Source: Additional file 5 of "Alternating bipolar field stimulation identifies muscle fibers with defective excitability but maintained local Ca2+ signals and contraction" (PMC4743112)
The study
The authors isolate single adult muscle fibres from the flexor digitorum brevis foot muscle of mice with collagenase, culture them overnight, stimulate them with brief electric pulses between two remote platinum wires, and image contraction and calcium.

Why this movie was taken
It tests the role of extracellular sodium. One fibre is loaded with rhod-2, a calcium indicator that brightens when calcium rises (shown in green). The three panels show the same fibre: left, normal extracellular sodium; centre, about 5 min after switching to sodium-free solution (sodium replaced by NMDG); right, about 5 min after return to normal sodium. In each, two pulses (1 ms, 15 V/cm) of opposite polarity are given 400 ms apart; in this study the first pulse typically came about 100 ms after the scan started. High-speed confocal, ×10 objective, 16.7 ms per frame, about 2 s. Scale bar 100 µm. "UNI" in the panel label is the authors' name for a class of fibre.

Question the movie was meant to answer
Where along the fibre, and when, does calcium change after each pulse, and does this depend on extracellular sodium?

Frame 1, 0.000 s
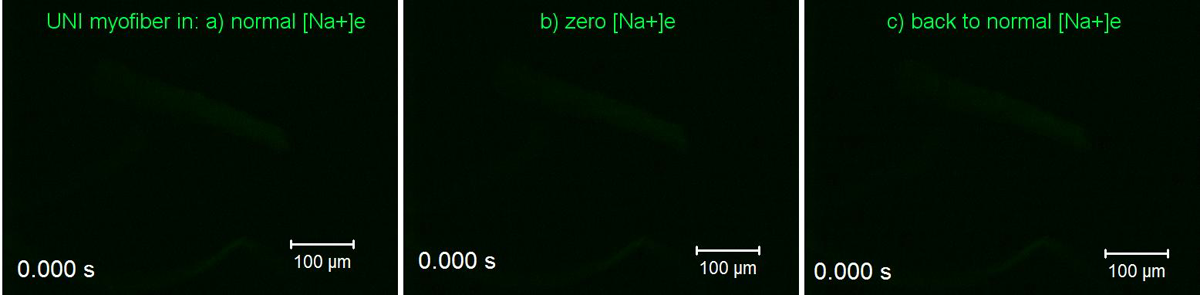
This single adult muscle fibre is at rest, holding its cytosolic calcium low, so rhod-2 shows only a faint rod, roughly 300 µm long, in all three conditions. In skeletal muscle generally, voltage-gated sodium channels in the sarcolemma and transverse tubules carry an action potential along the fibre and into its interior. There, Cav1.1 voltage sensors mechanically open ryanodine receptors, the sarcoplasmic reticulum releases calcium, and calcium binding to troponin allows contraction. SERCA pumps then return the calcium to the store.

Because release needs only tubular depolarisation, not sodium as such, removing sodium separates two possibilities. A propagated action potential should recruit the whole fibre within a few milliseconds, less than one frame here. Without it, the field alone may still depolarise the membrane directly, mostly at the end facing the cathode, and reversing polarity should swap the favoured end. Return to normal sodium checks that any loss is reversible and not damage or fatigue.

No pulse response is visible yet. The similarly dim signal in sodium-free solution suggests that about 5 min without sodium has not caused a large resting calcium rise, although rhod-2 at this brightness would miss a small one. A fainter, thin object below is probably another fibre or fragment.

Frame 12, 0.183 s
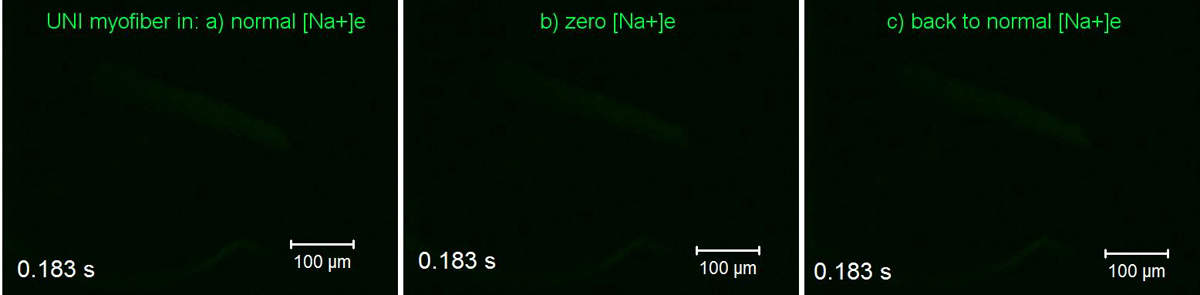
The fibre stays at rest in all three conditions. Rhod-2 remains at its dim baseline along the whole length, with no brightening at either end, and the fibre neither shortens nor shifts. SERCA and the closed ryanodine receptors are therefore probably still keeping cytosolic calcium low, with no spontaneous release large enough to see.

The first pulse usually comes near 0.1 s, so this silence has two readings. The pulse may simply be late in these recordings. Or it was delivered and did not trigger release, for instance because it stayed below threshold. The label favours the first reading: in this study "UNI" fibres respond uniformly to both field polarities, so neither pulse should fail. A missed transient is unlikely, since in such fibres rhod-2 signals generally outlast several frames. Because the fibre is equally silent in normal sodium, nothing here can be blamed on sodium removal.

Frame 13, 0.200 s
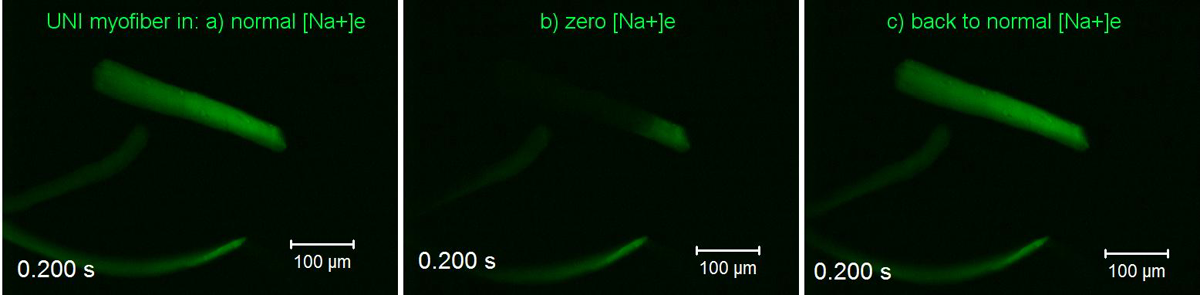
The first pulse has now triggered calcium release, and without sodium that release is confined to one end of the fibre. In normal sodium, rhod-2 brightens along the whole fibre within one frame, far too fast for calcium diffusion over about 300 µm, so a propagated action potential probably recruited the tubules throughout. In sodium-free solution only about the last quarter, at the narrower end, lights up, fading toward a remainder that stays at its resting level. There the field itself probably depolarises the membrane enough to move Cav1.1 and open ryanodine receptors, and with no sodium current to regenerate it, the depolarisation dies away along the fibre. That end presumably faces the cathode.

Two neighbouring fibres also brighten: evenly to the edge of view in the first recording, but fading away from the same side without sodium. After sodium returns their signal still fades with distance, though less steeply, so their conduction looks only partly restored. The main fibre's full-length release argues against damage or an emptied store.

The earlier silence therefore meant a late pulse, not a failed one. Shortening has probably just begun, since in both normal-sodium recordings the narrow end already lies about 7 µm inside its resting position.

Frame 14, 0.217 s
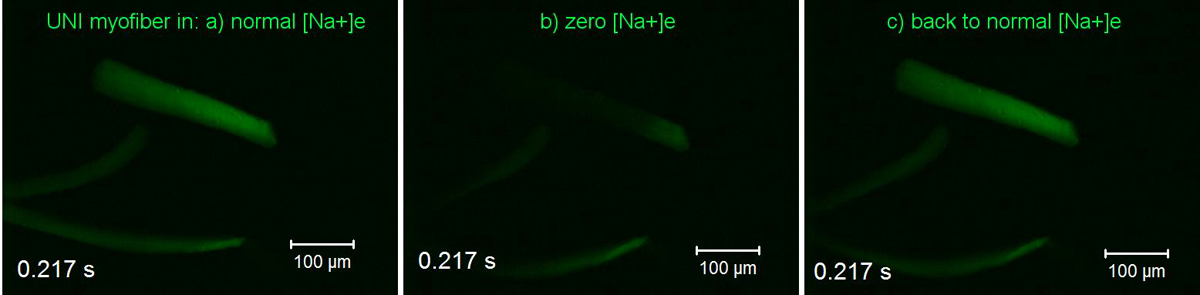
The fibre now shortens strongly in both normal-sodium recordings, just as its calcium transient starts to decline. Its narrow end pulls in by another 14 µm or so, to about 20 µm inside its resting position, or 6–7% of its length, while the broad end hardly moves and is perhaps stuck to the dish. Force therefore trails calcium, as expected if troponin and cross-bridges need time to respond. Rhod-2 dims along the whole fibre, probably because release has stopped and calcium is passing to troponin, parvalbumin and SERCA. Movement alone does not explain it, since the signal also falls in the stationary sodium-free fibre.

Without sodium, the responding end dims in place. The rest stays at its resting level, so release was truly confined, not caught partway through the scan. That end does not visibly shift, so any local contraction is too small to see. Local release can still make force: the long curved neighbour, lit on the same side, straightens partly without sodium, its visible part rising by about 16 µm against more than 40 µm in the first recording. After sodium returns it straightens only about as little as without sodium, in keeping with its incomplete recovery.

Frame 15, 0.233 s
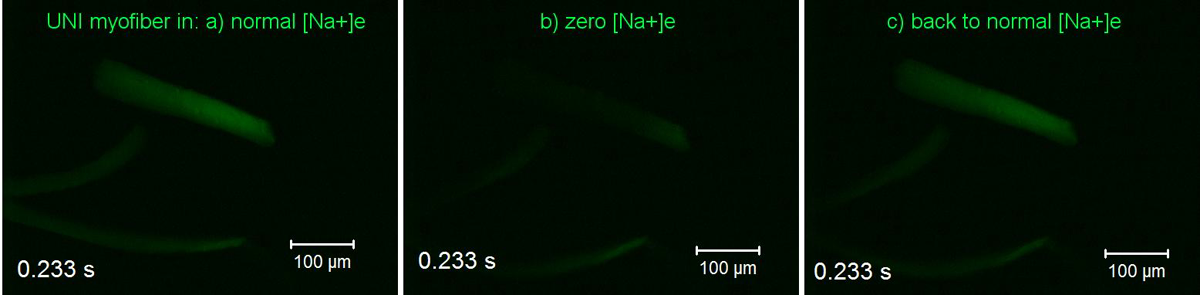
The fibre is now clearing calcium while still contracted. In both normal-sodium recordings rhod-2 dims along the whole length, yet the narrow end stays pulled in with no visible re-lengthening. Relaxation therefore trails the calcium fall, probably because calcium must leave troponin and cross-bridges must detach before the fibre can be stretched back. Parvalbumin and SERCA probably do most of the clearing, and rhod-2's own unbinding may make the decline look slower than it is. The narrow half stays brighter than the broad end, but focus or dye loading could explain that as easily as greater release.

Without sodium, the responding end also fades where it is, and no calcium wave advances into the dark remainder. Local release is thus not visibly regenerating itself by calcium-induced release. This fits ryanodine receptors under local voltage-sensor control, and suggests that calcium removal works without external sodium, as expected if SERCA dominates over sodium–calcium exchange.

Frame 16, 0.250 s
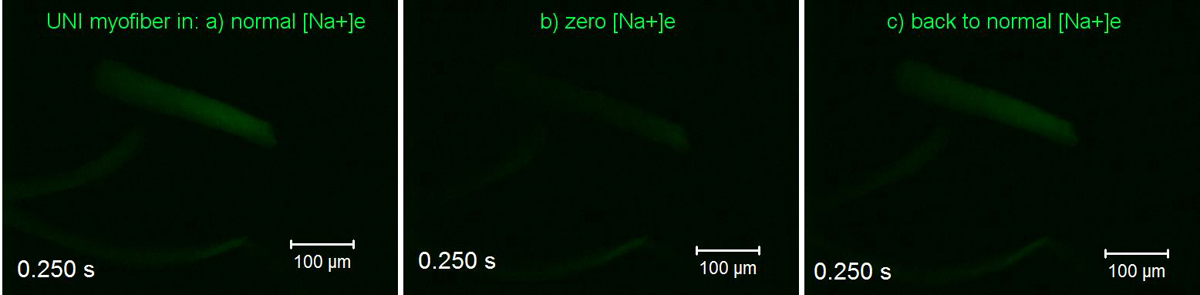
The fibre keeps clearing calcium, and relaxation of its contraction is at most just beginning. In both normal-sodium recordings rhod-2 dims again along the whole length, most obviously in the narrow half, which had the most signal to lose. No part falls silent well before another, as expected if calcium is bound by parvalbumin and pumped by SERCA locally throughout the fibre, rather than draining from one end. The narrow end stays near its pulled-in position; any outward creep is too small to count.

The lower neighbour in the first recording seems to bow again after flattening, so it is probably re-lengthening. Its elastic structures or attachments could restore its shape as cross-bridges detach, although its fading makes the outline uncertain.

Without sodium, the responding end has faded almost to the level of the silent remainder, which still has not joined in. Calcium removal therefore still needs no obvious contribution from external sodium, though the smaller local load makes rates hard to compare.

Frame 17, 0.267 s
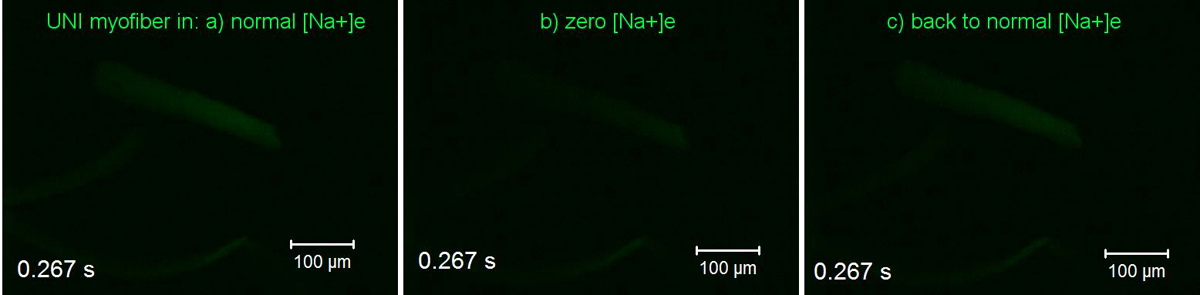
The fibre is now relaxing. In both normal-sodium recordings its narrow end moves back outward by about 7–8 µm, while the broad end stays put. In the first recording nearly half of the shortening is now recovered, and after sodium returns slightly less, but the difference of a few micrometres is close to what can be measured. The edge near mid-length seems to shift less than the tip, as expected if sarcomeres lengthen all along a fibre held at its broad end. Troponin has probably lost enough calcium for cross-bridges to detach, letting titin and other elastic elements, or the fibre's attachments, restore its length.

Rhod-2 keeps dimming along the whole fibre but is still above rest, especially in the narrow half, so re-lengthening begins before the calcium signal has fully recovered.

Without sodium, the fibre's end does not move and keeps only a trace of extra signal, with the remainder still silent. The first pulse's local response is thus nearly over, without spreading. The curved neighbour, which had straightened partly, is sagging back too, so its local contraction was also brief.

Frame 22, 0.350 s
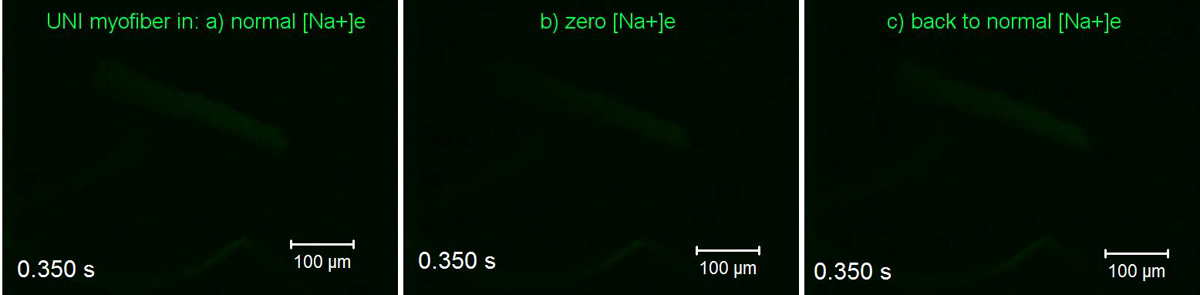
The fibre has now completed its twitch and is settling back toward rest. In both normal-sodium recordings the narrow end moves out by another 12–14 µm, most of it by 0.300 s and the last few micrometres by about 0.33 s, then holds at its starting length. The shortening therefore lasted a little over 0.1 s, consistent with the rapid cross-bridge detachment of a fast-twitch fibre. After sodium returns it re-lengthens with a lag of less than one frame, with no sign of lasting damage.

Rhod-2 falls noticeably until about 0.30 s, then creeps down, leaving a faint residue along the fibre, a few per cent of the peak. Such a slow tail probably reflects SERCA working at lower calcium while parvalbumin and troponin give calcium back, though mitochondrial dye could contribute. The narrow half stays slightly stronger, but it was so before the pulse too, so that part is a resting difference.

Without sodium, the responding end has nearly merged with the remainder, which never lit up. No new release appears in any condition; the second pulse is due near 0.6 s, when this fibre should be almost fully recovered.

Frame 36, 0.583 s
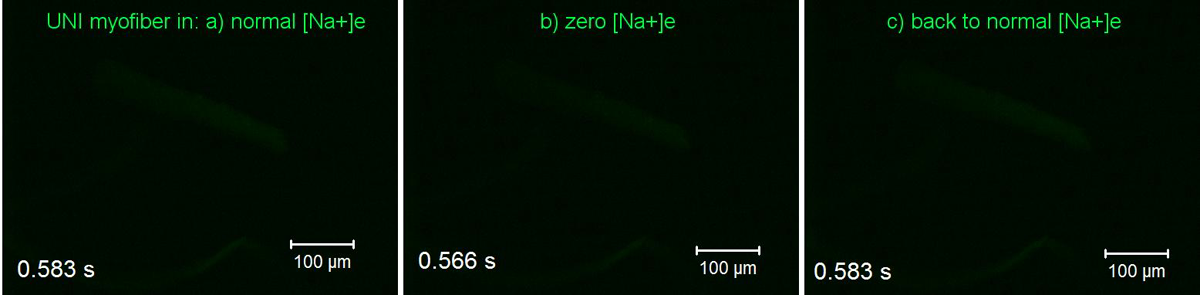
The fibre is back at rest between pulses, having cleared nearly all the released calcium. In both normal-sodium recordings the faint rhod-2 residue sinks only slightly further, slowly and along the whole length, to about 2% of the peak. That is still roughly a quarter above the resting brightness. The narrow end holds its recovered position. This slow tail again fits SERCA finishing the uptake while parvalbumin gives up its calcium. The narrow half still looks a little stronger, as it did before the first pulse, which favours uneven dye loading or focus over greater release there, at least in part.

Without sodium, the end that answered the first pulse has settled to a similarly dim baseline, and the remainder stayed silent throughout, so the local release produced no delayed spread.

No recording shows a spontaneous transient, so any response to the second pulse, due about now, will start from a quiet fibre. The sodium-free clock repeats 0.566 s here although the image itself has advanced, so no activation delay should be read from it.

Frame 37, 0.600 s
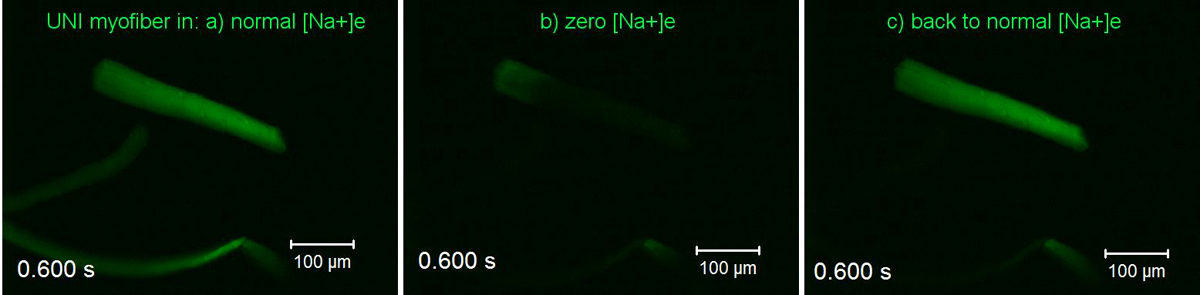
The second, opposite-polarity pulse now triggers release, and without sodium the responding site has switched ends. In sodium-free solution rhod-2 brightens at the broad end, fading over roughly the first quarter to third of the fibre, while the narrow end that answered before stays dim. Both ends therefore have working release machinery, and field direction selects between them. This strongly supports direct depolarisation of the cathode-facing membrane, moving Cav1.1 there without a regenerating sodium current.

In both normal-sodium recordings the whole fibre brightens within one frame, as expected of a propagated action potential started from either end. The narrow half is again brighter, as at rest, favouring dye loading or focus, though its lead shrinks somewhat with polarity. The narrow end has already moved in by several micrometres, but calcium is near its peak, so calcium again leads force.

The neighbours have not all recovered. The upper-left and the long lower fibre answered both pulses before the test, but now they stay dark in view without sodium and after its return. The short limb beside the long fibre's tip does the reverse: it lights only now, in all three recordings. It is therefore probably a separate fibre, one that already favoured one polarity in normal sodium.

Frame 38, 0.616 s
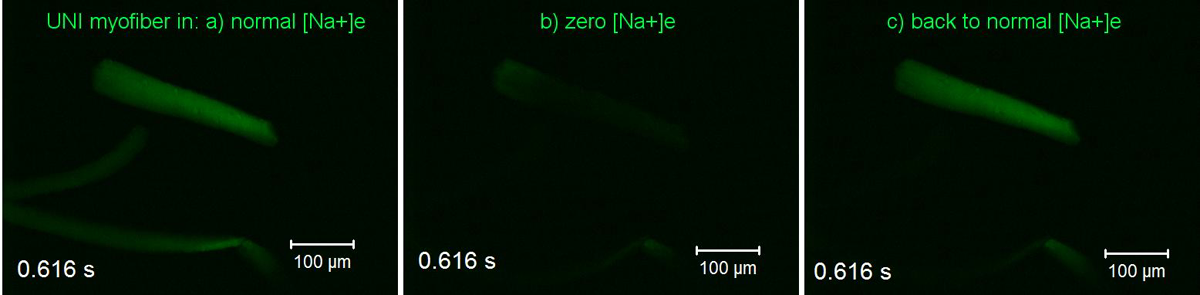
The fibre now twitches strongly a second time in both normal-sodium recordings, while its calcium is already falling. The narrow end pulls in by another 11 µm or so, to about 20 µm inside its resting position, and the broad end stays put, much as after the first pulse. Reversing the field therefore changes neither the size nor the direction of shortening, as expected if an action potential activates the sarcomeres throughout and attachment of the broad end decides which end moves. The field itself is not dragging the fibre, because the sodium-free fibre receives the same pulse without visibly shifting. The long curved neighbour straightens again in the first recording, so it too is contracting. In the other two recordings it neither lights nor clearly straightens, so there its missing calcium release is matched by missing force.

Without sodium, rhod-2 at the broad end fades where it rose and does not advance toward the narrow end. Local release thus ends without spreading from this end either, which again suggests voltage-sensor control rather than calcium-induced regeneration.

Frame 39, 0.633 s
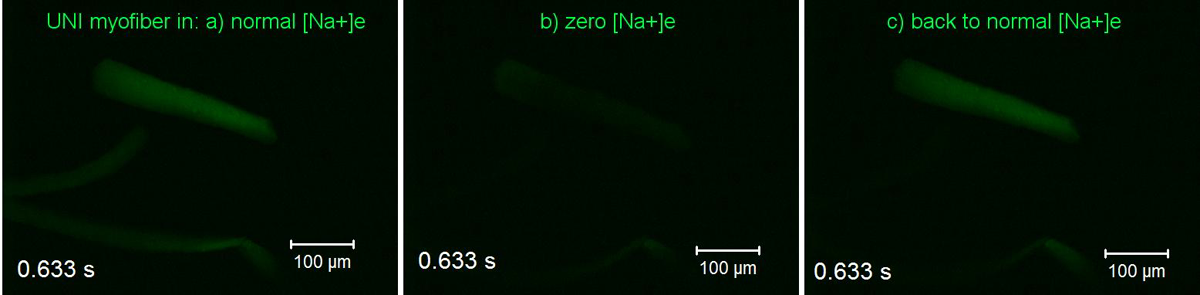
The fibre is clearing calcium from its second transient while still contracted, repeating the order seen after the first pulse. In both normal-sodium recordings rhod-2 dims sharply along the whole length, yet the narrow end stays pulled in. Its narrow half shifts sideways by only a few micrometres, too little to call relaxation. The matching sequence suggests that troponin, parvalbumin and SERCA handled this second load much as the first, so the 400 ms rest was probably enough for near-complete recovery.

The lower neighbour in the first recording already bows again at its bend while its rhod-2 signal falls, so it is probably re-lengthening sooner than the main fibre, perhaps because it is attached differently.

Without sodium, the broad end fades nearly to the level of the remainder, and the narrow end does not light up late. Release at both ends has therefore now been brief and local, with calcium removal again needing no obvious external sodium.

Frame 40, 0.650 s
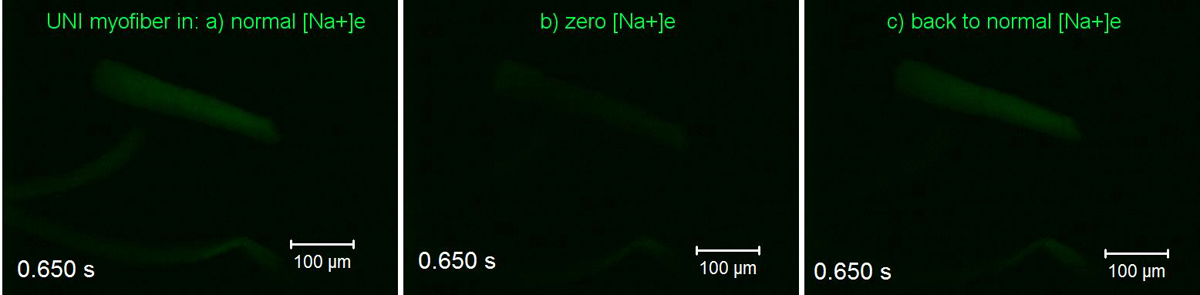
The fibre keeps pumping and buffering away its second calcium load, and relaxation is at most just starting. In both normal-sodium recordings rhod-2 drops clearly along the whole length, and the narrow half fades faster than after the first pulse. It keeps about 16% of its rise here, against about 26% at the same point before, while the broad end keeps slightly more than before; the recording after sodium returns shows the same shift. Field direction therefore seems to colour the local transient a little even when the whole fibre responds, perhaps by adding to depolarisation at the cathode-facing end. The narrow end creeps outward by only a few micrometres, near the measurement limit, while the middle of the fibre hardly moves. Cross-bridge detachment seems to follow calcium removal at a similar pace to the first twitch, with no sign of slowing from fatigue or from the sodium-free period.

The responding neighbours fade as well, so they are probably clearing calcium on a similar timescale.

Without sodium, the broad end has almost merged with the dim remainder, leaving a small extra signal. The narrow end is still silent, so release at the new site has again ended without spreading.

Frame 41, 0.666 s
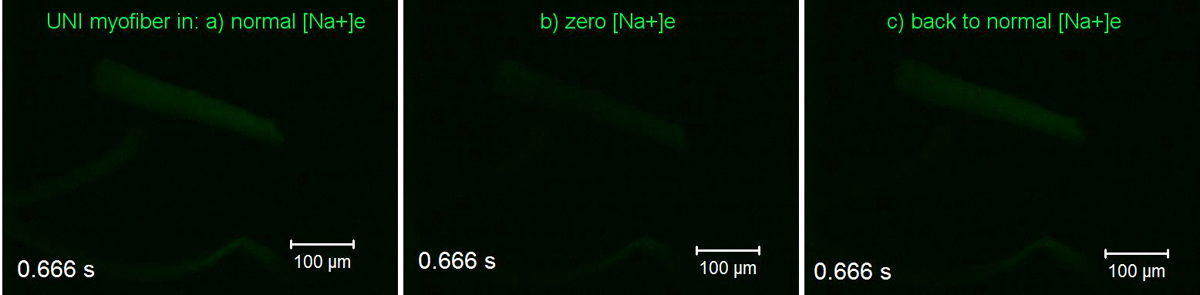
The fibre is now relaxing from its second twitch. In both normal-sodium recordings its narrow end moves back outward by about 7–8 µm while the broad end stays put, so roughly half of the shortening has been recovered. A small step on the fibre's edge near mid-length shifts the same way by several micrometres, so sarcomeres in the broad half are probably lengthening too, not just those near the free tip. After sodium returns the tip trails the first recording by about 2 µm. The same small difference followed the first pulse, so relaxation there may lag by a fraction of a frame. Calcium falls no more slowly there, so slower clearance is not an obvious reason, and a frame-timing offset could produce it.

Rhod-2 dims further along the whole length but stays above rest. Re-lengthening thus again gets clearly under way about four frames after release, before clearance is complete, probably as troponin loses calcium and cross-bridges detach.

Without sodium, the broad end is now almost indistinguishable from the remainder, and the fibre neither moves nor shows any spread.

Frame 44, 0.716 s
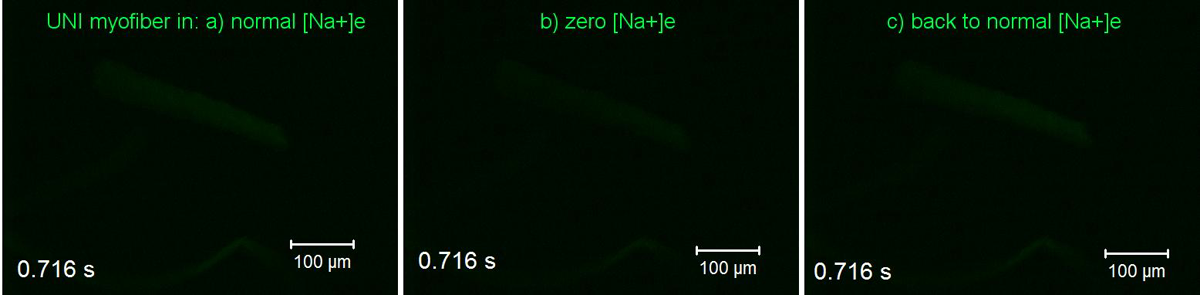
The fibre has now completed its second twitch and is back near resting length in both normal-sodium recordings. In the first, the narrow end moves out by another 8 µm or so, mostly by 0.700 s. After sodium returns it covers about 10 µm over the same three frames. The small lag seen earlier, about half a frame, leaves no incomplete relaxation, so it is either a very slight slowing or a timing offset. Both twitches last a little over 0.1 s, suggesting that cross-bridge detachment is not measurably impaired by reversing the field or by the sodium-free period.

Rhod-2 still dims along the whole fibre, but in smaller steps, leaving a weak residue. Clearance is therefore entering the same slow tail as before, probably SERCA uptake while parvalbumin returns its calcium.

Without sodium, the broad end looks merged with the remainder, although it is still slightly brighter than before its own response, so it too has a small tail. No late release appears, and both local responses ended where they began.

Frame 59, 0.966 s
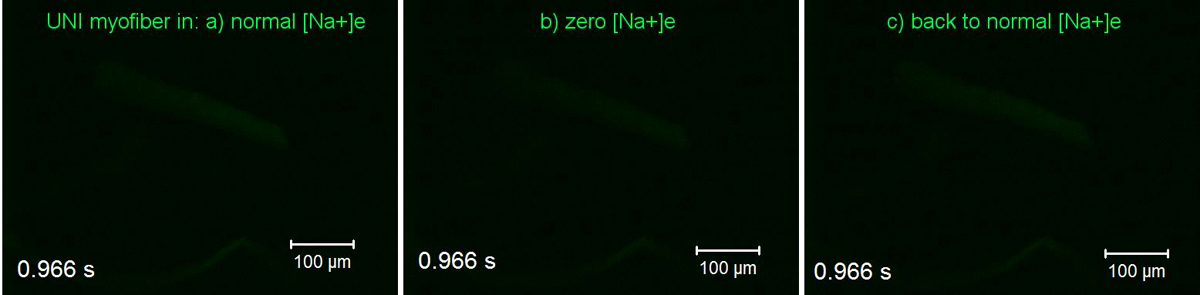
The fibre is quiet again but has not quite cleared its second calcium load. In both normal-sodium recordings the rhod-2 residue sinks gradually along the whole length, while the narrow end holds its recovered position. The signal is now under 3% of the peak, yet about a third above its brightness before the first pulse. This slow tail resembles the one after the first pulse, slightly higher because the second load adds to what was left, and again probably reflects SERCA uptake as parvalbumin gives up calcium. Calcium held in mitochondria, which can also take up rhod-2, could contribute. No second transient or twitch follows, so each brief pulse produced one visible release and no repetitive firing that this frame rate would reveal.

Without sodium, the fibre stays dim and still, with no delayed release at either end. The middle, which never responded, has kept exactly its starting brightness, so the residue elsewhere follows release and is not drift of the recording. The narrow half remains more visible than the broad end, as it was before any pulse, which favours uneven dye loading or focus over leftover calcium.

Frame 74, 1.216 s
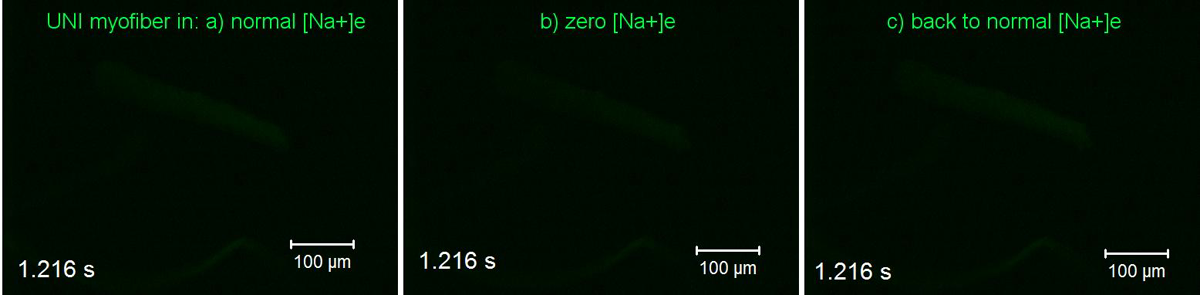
The fibre stays still in all three conditions, about 0.6 s after the second pulse, while calcium creeps further toward baseline. In both normal-sodium recordings rhod-2 sinks slowly along the whole length, too little to see between neighbouring frames but clear when frames are averaged. The excess over rest falls from about a third to about 30%. SERCA uptake and parvalbumin's return of calcium are therefore probably still going on, over a second or more.

The fibre looks brighter in normal sodium, before and after the test, than without sodium. Most of that difference appeared with the pulses, since the three recordings started much closer together. A calcium residue from the two whole-fibre releases explains it best, because most of the sodium-free fibre released nothing. The unchanging middle of that fibre also argues against bleaching or dye loss during a recording. A small fixed difference, from focus, resting calcium or dye content, remains underneath.

Without sodium, neither end releases calcium again and no wave starts, so the local responses leave no visible delayed instability in the store.

